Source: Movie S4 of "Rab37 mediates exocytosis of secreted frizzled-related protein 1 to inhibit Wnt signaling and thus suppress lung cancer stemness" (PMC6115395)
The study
The authors work with human lung cancer cell lines in which the small GTPase Rab37 is overexpressed, mutated or knocked down, and ask how Rab37 relates to the secreted Wnt antagonist SFRP1 and to stem-like properties of the cells.

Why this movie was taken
It is one of four matching live-cell movies (empty vector, wild-type Rab37, constitutively active Q89L, and dominant negative, GDP-bound T43N). This one shows PC-14 lung cancer cells stably expressing Flag-Rab37 T43N and transfected with GFP-tagged SFRP1 16–18 h before imaging. Green is GFP-SFRP1; Rab37 itself is not shown in a separate colour. Single panel, TIRF microscopy with a 100x objective, intended to show fluorescence about 100–200 nm from the glass, close to the plasma membrane. One frame every 3 s for about 2 min; the clock at lower left reads minutes:seconds. Scale bar 20 µm.

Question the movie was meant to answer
How does the GFP-SFRP1 signal near the plasma membrane behave over time in cells expressing this Rab37 mutant?

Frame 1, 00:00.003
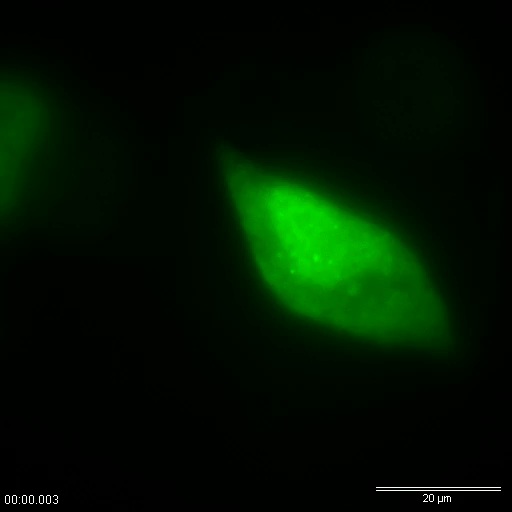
PC-14 lung cancer cells here make GFP-SFRP1, a secreted protein that binds Wnt ligands outside the cell and so dampens Wnt signalling. Secreted proteins of this kind normally enter the ER, pass through the Golgi and leave in vesicles that travel to the plasma membrane, dock and fuse. Rab GTPases steer such vesicles: in the GTP-bound form they recruit effectors for transport and tethering. The T43N mutant stays GDP-bound and probably also ties up the exchange factors that endogenous Rab37 needs. The movie therefore asks whether SFRP1 carriers still reach the membrane and release cargo when Rab37 cannot be activated.

At the start, the spindle-shaped cell holds plenty of GFP-SFRP1. Most of it forms a diffuse pool, strongest in a broad central region, with only a few discrete puncta near that region's edge and almost none resolved toward the tapered ends. The puncta are candidate vesicles, though endosomes or aggregates would look alike. The central pool may be ER and Golgi cargo, but the hazy signal suggests light from deeper than the TIRF layer, so it cannot be assigned to the membrane. One frame cannot show whether carriers are stalled, moving or fusing; the puncta's behaviour over time must decide.

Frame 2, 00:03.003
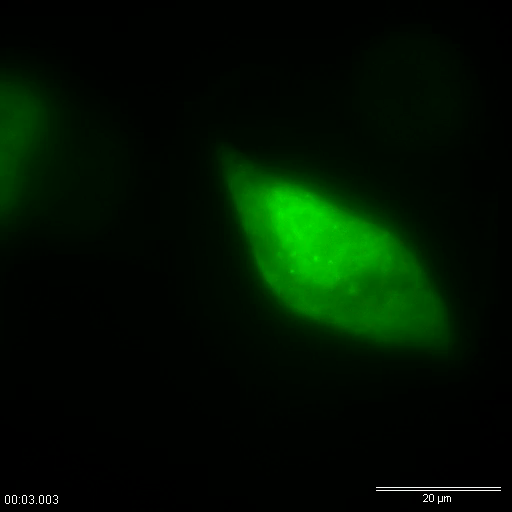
The GFP-SFRP1 puncta stay essentially where they were over these 3 s, so the candidate carriers are not making long-range runs. The brightest spots along the lower edge of the central pool keep the same spacing to within a few tenths of a micrometre. In other cells, motor-driven vesicles on microtubules often travel around 1 µm/s, enough to cross several spot widths in this time.

One faint punctum dims and a neighbour becomes slightly clearer, but both changes are within frame-to-frame flicker. No spot brightens and spreads as a fusing vesicle would, though release can finish in under a second and be missed at this sampling. The diffuse pool also keeps its distribution.

This fits carriers held in place, perhaps because inactive Rab37 cannot recruit transport or tethering effectors. Docked vesicles, static endosomes or aggregates would look the same, and 3 s is too short to show a block.

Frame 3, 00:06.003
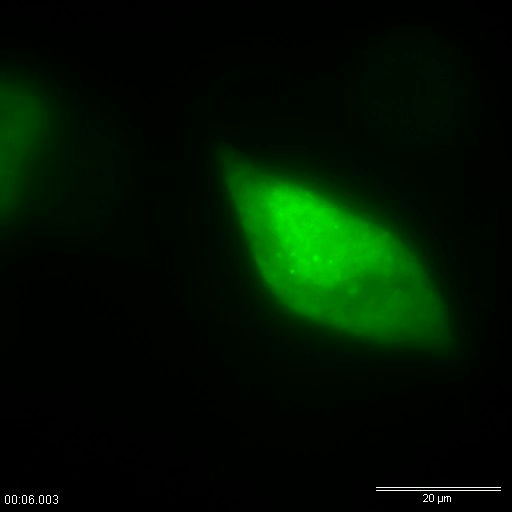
The GFP-SFRP1 carriers are still held in place 6 s into the movie. The same five or six puncta at the lower edge of the central pool and the one near its upper margin persist, each shifting by no more than about 0.2 µm. A small vesicle loose in the cytosol would probably wander further than this in 3 s, so these structures seem to be physically held, perhaps in cortical actin, on a larger organelle or at a docking site. That refines the earlier idea: failed recruitment of motors by inactive Rab37 could explain the lack of runs, but not by itself what anchors the puncta.

The faint outer punctum looks slightly sharper and the hazy patch below the pool slightly softer, both within flicker. No punctum vanishes or spreads into a halo, so there is no sign of release, and the diffuse pool is unchanged. Whether the T43N mutant causes this immobility needs the matching movies.

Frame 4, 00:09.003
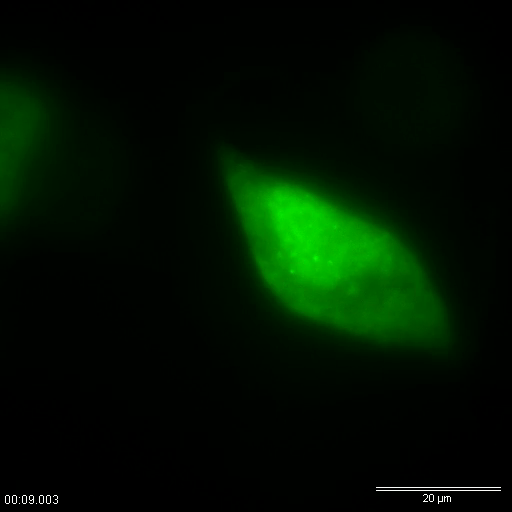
The GFP-SFRP1 carriers remain anchored at 9 s, with no sign of cargo release. The two brightest puncta at the lower edge of the central pool and their neighbour hold their positions to within 0.1 µm. The one near the upper margin shifts by less than 0.2 µm, which is local jitter rather than transport.

The outermost faint punctum loses contrast without a spreading halo, while its inner neighbour barely changes. The outermost looked sharper 3 s ago, so this is probably flicker or a slight change in depth. In an evanescent field, a vesicle moving tens of nanometres away from the glass dims without moving sideways. A fusion completed between frames cannot be excluded, but a punctum that returns in place would argue against it.

No new carrier appears in the tapered ends and the diffuse pool keeps its shape, so there is no visible resupply from the central store to the periphery. Nine seconds is still too short to call this a secretory block.

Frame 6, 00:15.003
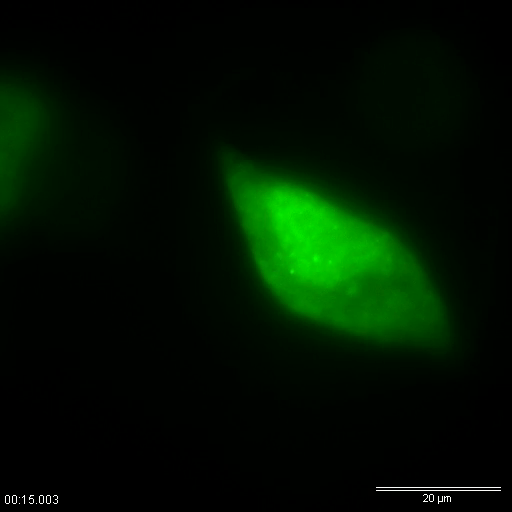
The GFP-SFRP1 carriers stay anchored through 15 s, but the second-brightest one, at the pool's outer border, brightens by about a fifth in place. The third punctum of the lower group rises too, although more gently lit neighbours do not all follow. No halo spreads from the border punctum and it stays within 0.1 µm of its site, so a small movement toward the glass or a frame-wide fluctuation is likelier than release. Fusion of a partly quenched carrier could also begin with a brightening, so its signal in the following frames matters.

The other main puncta keep their positions to within about 0.2 µm. The faint outer punctum that lost contrast at 9 s is still detectable at the same site, which argues against its having emptied.

Persistence over 15 s makes a freely diffusing vesicle still less likely. It suits tethering to cortex or a larger organelle, or docking without fusion, as inactive Rab37 might cause. Long-lived endosomes or aggregates remain equally possible. The central pool looks about 4% brighter, within its frame-to-frame swings, so this is not evidence of cargo build-up.

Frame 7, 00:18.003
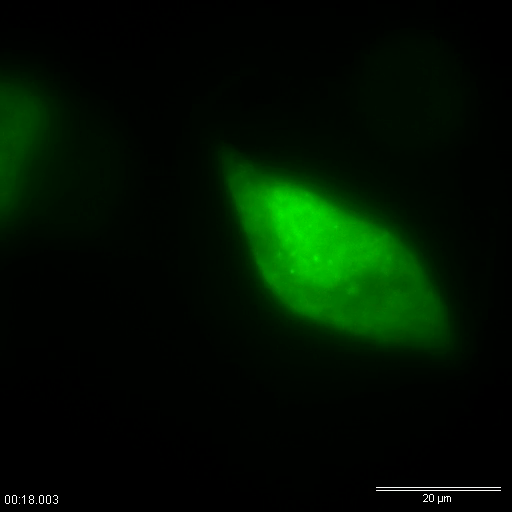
The cell still holds its GFP-SFRP1 carriers in place at 18 s, with no clear release. The main puncta of the lower group and the one near the upper margin stay within about 0.1 µm of their earlier sites.

The border punctum loses the brightness it gained at 15 s and ends slightly below its starting level, and the third punctum also loses contrast. Neither moves or leaves a spreading halo, while the outermost faint one becomes marginally clearer. A brief rise and fall of an intact spot suits a small movement in depth, or noise. Partial release through a transient pore would look similar at this sampling, but full fusion should have removed the spot. The third punctum's reappearance at the same site would argue against its having fused.

The diffuse pool falls by about 4%, reversing its rise at 15 s. The neighbouring cell does not dim, so bleaching shared by the field is not the explanation. Such whole-cell swings suggest changing focus or illumination of this cell rather than secretion. No carrier enters the tapered ends.

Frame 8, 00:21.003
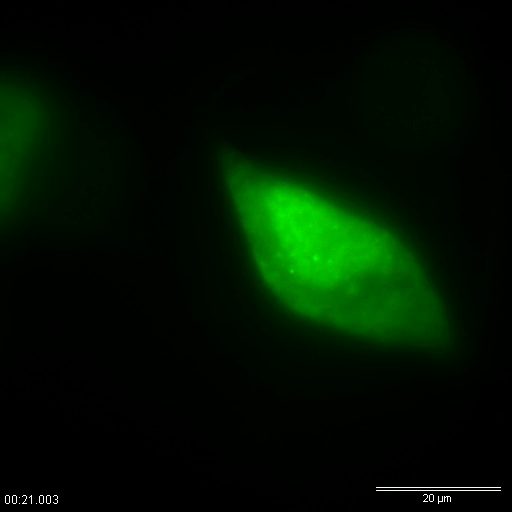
The cell still shows no resolvable release of GFP-SFRP1 at 21 s. The third punctum of the lower group, the one to follow, is clearer again at its earlier site, so its dimming at 18 s was probably flicker or a small movement in depth rather than fusion and emptying. The border punctum and the brightest one also stay within about 0.1 µm of their sites, consistent with continued tethering.

The punctum near the upper margin changes little, and the hazy patch below the pool is unchanged within flicker. A faint, broad spot at the cell's far shoulder is present, as it has been since the start, so it is a resident structure rather than a carrier arriving now.

The diffuse pool regains about half of the brightness it lost at 18 s, so that dip was a fluctuation and not cargo leaving the cell. Stable puncta fit carriers that cannot progress without active Rab37, but long-lived endosomes or aggregates would behave the same way.

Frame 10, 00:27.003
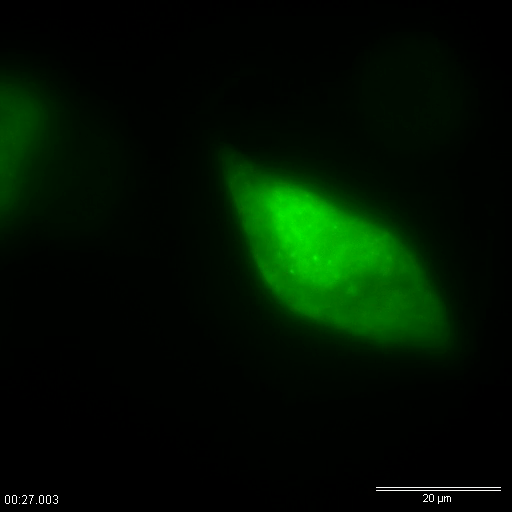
The cell still keeps its GFP-SFRP1 carriers tethered at 27 s, with no visible release. The three main puncta at the lower edge of the central pool stay within about 0.1 µm of their sites. The third, which dimmed at 18 s, is distinct at 24 and 27 s, further evidence that it did not empty its cargo. The punctum near the upper margin is clearer at 24 s and weaker again at 27 s, always in place. Such reversible changes are expected of an intact structure that flickers or shifts slightly in depth, whereas full fusion would disperse soluble SFRP1 for good.

The border punctum weakens a little at each step between 21 and 27 s, without moving, widening or leaving a halo. The drop is too small yet to separate from flicker. The outermost faint one also loses contrast.

The hazy patch below the pool stays put and unchanged, and none of the puncta enters the tapered ends. Nearly half a minute of persistence fits carriers stalled without active Rab37, although it does not separate them from long-lived endosomes or aggregates.

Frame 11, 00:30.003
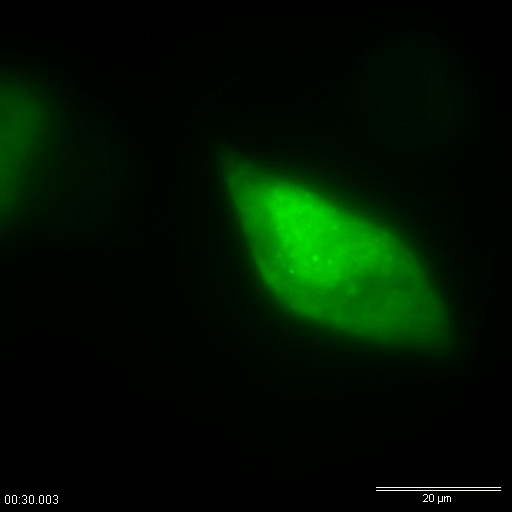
The cell shows no visible transport or release of GFP-SFRP1 between 27 and 30 s. The three main puncta at the lower edge of the central pool, and the one near its upper margin, stay within about 0.1 µm of their sites, so whatever tethers them still holds. The third punctum and the inner faint outer one lose some contrast in place and the outermost stays weak, while the upper-margin and border puncta become a little clearer. Similar dips have reversed before, and neighbours changing in opposite directions do not look like release.

In other cells, secretory carriers are acidic, about pH 5.2–5.7, and a pH-sensitive GFP in them brightens sharply on opening to the neutral medium before the cargo spreads (PMC4256261). Ordinary GFP should flash less. No punctum here brightens and then spreads, though an event shorter than 3 s could be missed. Half a minute of stability fits carriers stalled before fusion, as inactive Rab37 might cause, but equally fits endosomes or aggregates.

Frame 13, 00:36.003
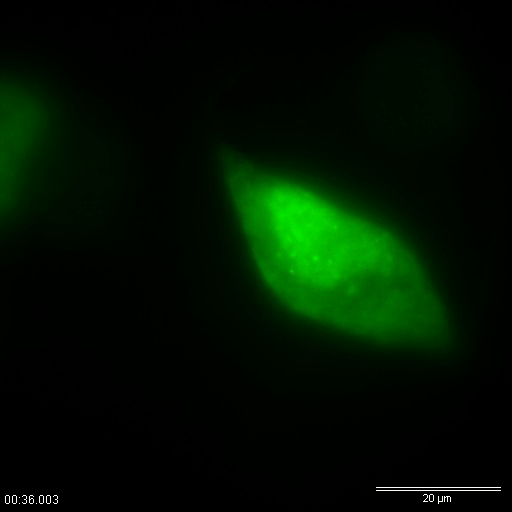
The cell keeps its GFP-SFRP1 carriers tethered through 36 s, again without visible transport or release. The two faint outer puncta beside the lower group, which had lost contrast at 30 s, are distinct again at the same sites, and the inner one now stands out more clearly than before. Both had regained contrast by 33 s and remain visible at 36 s, so they were probably never emptied. Refilling of exactly the same two sites by new carriers is possible but less likely than small movements in depth or fluctuating contrast against the hazy pool.

The three main puncta and the one near the upper margin stay within about 0.1–0.2 µm of their sites. No punctum flashes and spreads, and none enters the tapered ends. This strengthens the case for long-lived, intact structures, but not for a specific fusion block: carriers waiting for active Rab37, endosomes and aggregates could all persist like this.

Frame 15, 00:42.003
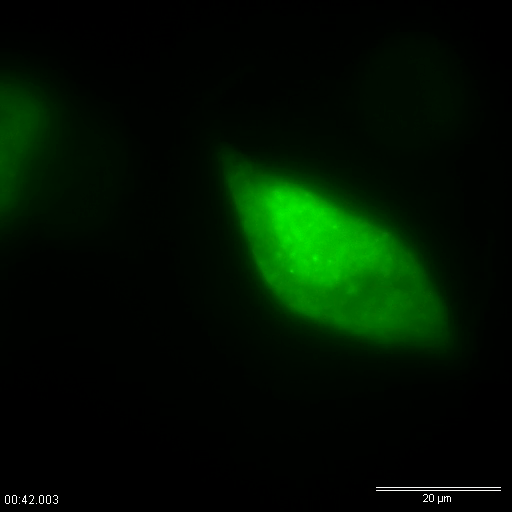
The cell still neither moves nor visibly releases its GFP-SFRP1 carriers between 36 and 42 s, but the border punctum is now losing signal. It is about a fifth weaker than over the first 20 s, while the brightest punctum beside it is not. It keeps its site and its width and leaves no halo, so slow bleaching, a drift in depth or gradual loss of cargo are all possible, and rapid full fusion is not.

The brightest punctum and the one near the upper margin stay within about 0.1 µm of their positions. The third loses contrast at 42 s, and the inner faint outer one dips at 39 s and partly recovers, again without a flash. Both have dipped and returned before.

The faint structure at the cell's far shoulder remains at its site and is a little clearer at 42 s. Its fixed position suggests a membrane fold or tethered carrier rather than a vesicle travelling outward from the pool. Persistence now exceeds 40 s, which remains compatible with stalled secretion under inactive Rab37 but does not identify the puncta as secretory carriers.

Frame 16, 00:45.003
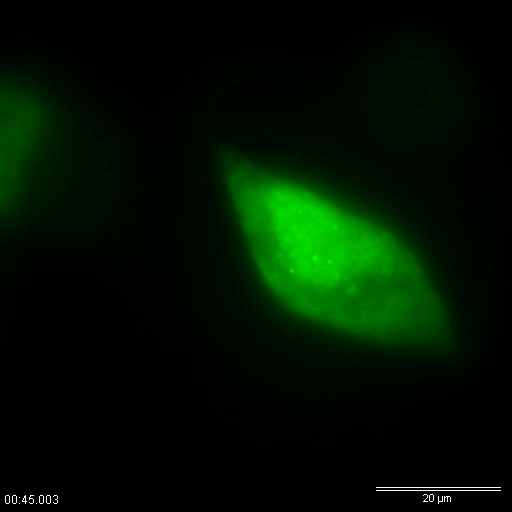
The cell still holds its GFP-SFRP1 carriers in place at 45 s, with no visible delivery or release. The third punctum of the lower group, which had dimmed at 42 s, is distinct again at the same site, so that dip was probably not emptying. Its two brighter neighbours and the punctum near the upper margin stay within about 0.1 µm of their sites.

Nearly all the puncta and the fine texture of the pool sharpen together in this frame, probably because the stored video refreshes its detail here, so the simultaneous gain does not report more cargo. A very faint spot inside the central pool is likewise no evidence of an arriving carrier. The two faint outer puncta remain detectable. The pool is not dimmer, so the cell has lost no measurable cargo over these 3 s.

Repeated recovery in place suggests intact, tethered structures. Carriers stalled without active Rab37 would behave this way, but so would endosomes or aggregates.

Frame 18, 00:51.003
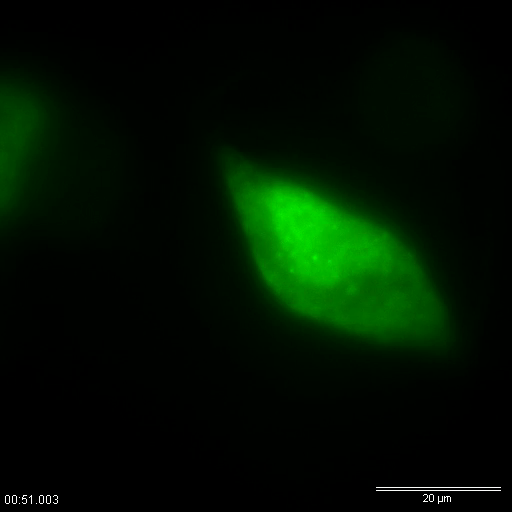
The cell still holds its GFP-SFRP1 carriers at the same sites at 51 s, but the punctum near the upper margin of the central pool has faded in place. It was still clear at 48 s and is now only a faint spot. A smaller dip at 21 s had reversed by 24 s, and no flash or spreading halo accompanies this one, so a small movement in depth or flicker is likelier than fusion. Release between frames remains possible if it does not return.

The three puncta of the lower group stay within about 0.1–0.2 µm of their positions. The border one is now about a quarter below its early level, still without a change in width. The outermost faint one remains detectable. The faint structure at the far shoulder becomes slightly more spot-like without visible travel from the pool.

The whole pool, including the side facing that shoulder, dims by about 4–5% from 48 s. With no cargo visibly leaving it, a slight focus or illumination change is a better explanation than secretion. Stalled carriers still fit, though their identity remains unproven.

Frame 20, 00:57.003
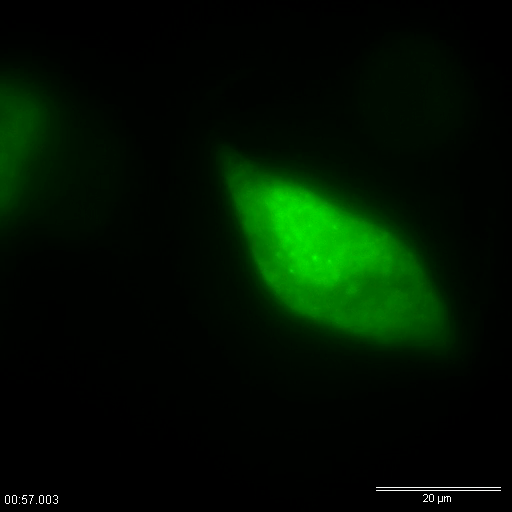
The cell still retains its GFP-SFRP1 carriers without visible release at 57 s, and the punctum in doubt has returned. The one near the upper margin of the central pool, faint at 51 s, is clearer by 54 s and distinct at 57 s, within about 0.2 µm of its earlier site. This makes emptying by full fusion unlikely and supports flicker or a small movement in depth; a new carrier arriving at exactly that site is possible but less likely.

The three puncta of the lower group hold their positions, and the two faint outer ones stand out somewhat better. The structure at the far shoulder loses its spot-like look again, so its sharpening at 51 s was not a carrier arriving.

Nearly a minute of persistence fits cargo held before release when Rab37 is inactive, yet static endosomes or aggregates still explain it equally well.

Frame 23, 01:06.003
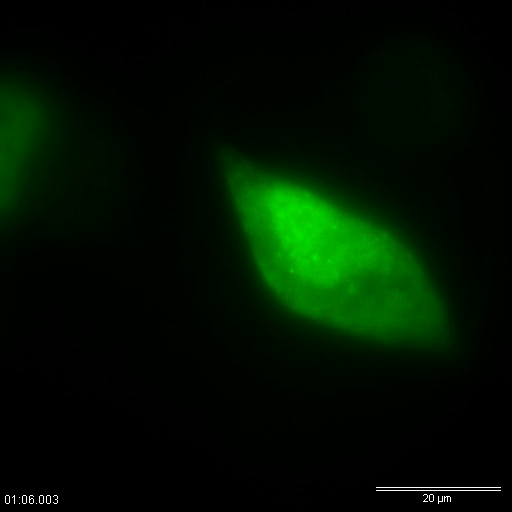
The cell still keeps its GFP-SFRP1 carriers at fixed sites through 66 s, with no visible delivery or release. The two brightest puncta at the lower edge of the central pool stay within about 0.1 µm of their positions over this interval. The brightest loses about a sixth of its contrast between 63 and 66 s, and the third, the one near the upper margin and the two faint outer ones weaken slightly, without a flash or spreading halo. The diffuse pool dims by almost 5% from 60 to 66 s as they do. Because separated puncta and the pool weaken together, a slight focus or illumination change is likelier than simultaneous fusion.

The structure at the far shoulder becomes more spot-like at 63 and 66 s, as it did at 51 s. Since it reappears at the same site with no track from the pool, it is probably a local structure moving in and out of focus, not a newly delivered carrier. Such lasting immobility still fits cargo stalled without active Rab37, but does not exclude static endosomes or aggregates.

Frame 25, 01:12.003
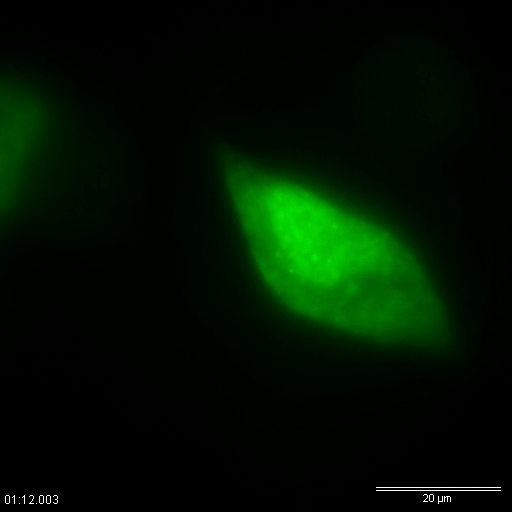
The cell still holds its GFP-SFRP1 carriers in place at 72 s, and several that weakened by 66 s have come back at the same sites. The one near the upper margin of the central pool is clearly distinct at 72 s, and the outermost faint punctum is clearer again. The third punctum sharpens at 69 s, then softens. Recovery in place makes emptying of these unlikely and favours a brief focus change; bleaching alone would not reverse.

The recovery is not general: the brightest punctum regains little, and the border punctum remains about 30% below its early level. Neither flashes, spreads or moves. The border punctum's loss now looks lasting rather than a flicker, although slow bleaching or a drift out of focus could produce it as well as loss of cargo.

The far-shoulder structure loses its spot-like look while the upper-margin punctum brightens, as expected if it lies at a slightly different depth. The cargo mostly remains in fixed structures, possibly carriers waiting on active Rab37, possibly endosomes or aggregates.

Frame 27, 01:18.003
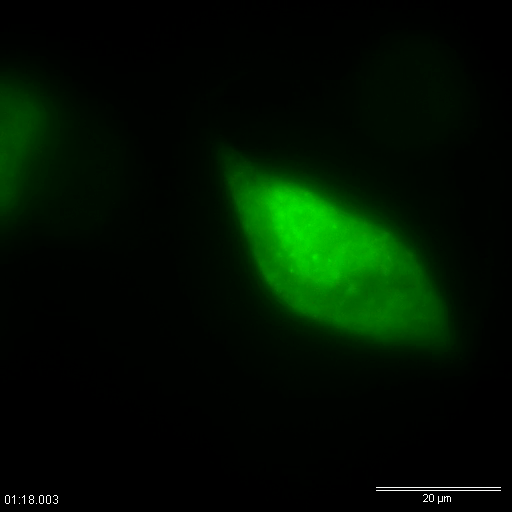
The cell still keeps its GFP-SFRP1 carriers tethered through 78 s, with no visible delivery or release. The three main puncta of the lower group hold the same arrangement and move little over these 6 s, but all now lie 0.2–0.3 µm from where they began, displaced in the same direction. This is a slow creep shared by the group, about a thousand times slower than typical motor-driven vesicles, and not independent transport.

The punctum near the upper margin, very clear at 72 and 75 s, is slightly weaker at 78 s, and the outermost faint one stays weak. The border punctum dims further, to about a third below its early level, in place and without a halo.

The far shoulder and the faint spots beside it look only marginally clearer, within flicker, so cargo need not be passing from one site to the other. A slight difference in depth across the cell would be enough, and no spot shows a track from the pool. Cargo stalled without active Rab37 still fits, as do static endosomes or aggregates.

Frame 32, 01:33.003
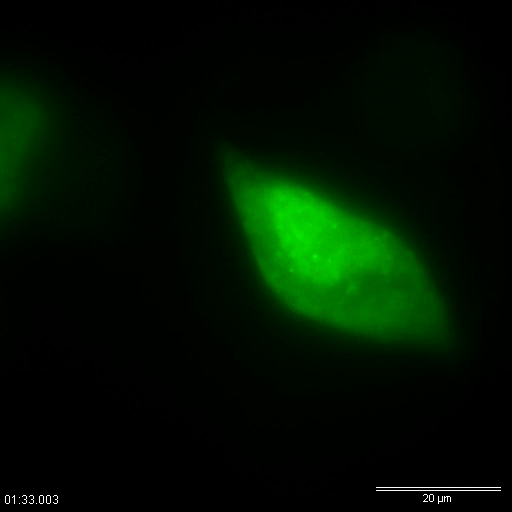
The cell still holds its main GFP-SFRP1 carriers through 93 s, but faint spots are now appearing on the opposite side of the pool. One at the pool's corner below the far shoulder and one at the cell margin beside it stand out at 90 and 93 s, stronger than at any earlier time. Neither shows a path from the pool. Slow arrival from deeper in the cell is possible, but so is a tilt or focus change bringing resident structures into view. The stored image sharpens as a whole at 90 s, so they may have become visible somewhat earlier.

The lower group creeps on slowly and together, without independent runs. The border punctum stays about a third below its early level. The upper-margin punctum is as clear as at 78 s, and the outermost faint one regains contrast in place, so neither had probably emptied.

The diffuse pool is unchanged within its frame-to-frame swings. Cargo stalled without active Rab37 remains plausible for the persistent puncta, as do static endosomes or aggregates.

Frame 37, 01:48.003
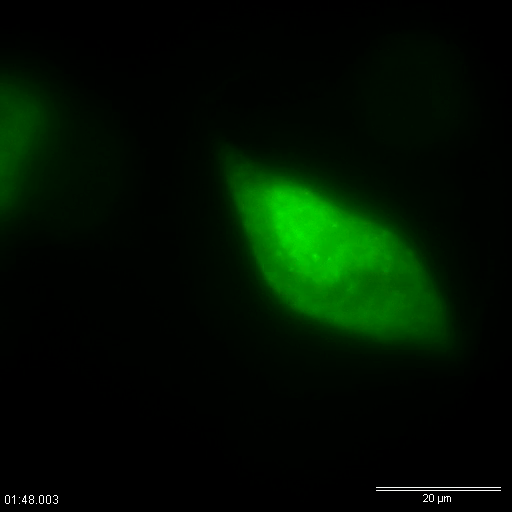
The border GFP-SFRP1 punctum nearly disappears between 105 and 108 s, falling to about 40% of its early contrast, while the cell's other main carriers keep their sites. It drops in place, without a flash, widening or spreading halo. This could be loss of cargo between frames, but the pool also dims by about 4% and the upper-margin punctum weakens at the same moment, so a shift of focus probably contributes. Return at the same site would argue against complete emptying.

The brightest punctum and the one near the upper margin move no more than about 0.1 µm in these 15 s. Since the start, the lower group has crept together by almost 0.4 µm.

The spots at the pool's corner below the far shoulder and at the cell margin beside it remain visible where they appeared at 90 s, without approach tracks. A spot at the pool's upper edge is also clear, but it has been there from the beginning. Static puncta still suit carriers stalled without active Rab37, and endosomes or aggregates too; comparison with the matching movies is needed.

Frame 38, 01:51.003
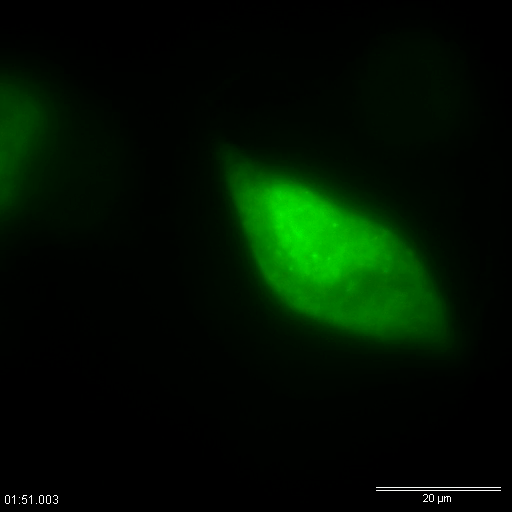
The border GFP-SFRP1 punctum returns at 111 s within about 0.15 µm of its earlier position, so the cell had not emptied it completely at 108 s. It recovers only to a little over half of its early contrast, which leaves partial loss of cargo, bleaching or a lasting change in depth all possible. The upper-margin punctum and the pool brighten again with it, supporting a transient focus shift at 108 s.

The brightest punctum and the rest of the lower group move together by about 0.1 µm, the largest common step so far. A shared step suggests movement of the cell or of the whole region, not transport of single carriers.

On the side of the pool nearest the far shoulder, the faint spots remain in place. One looks slightly elongated, but a single frame cannot show whether it is a tubule, two close vesicles or noise. That they stay put fits dim, tethered structures better than carriers passing through. The tapered ends gain no carriers. Cargo stalled without active Rab37 still fits, as do endosomes or aggregates.

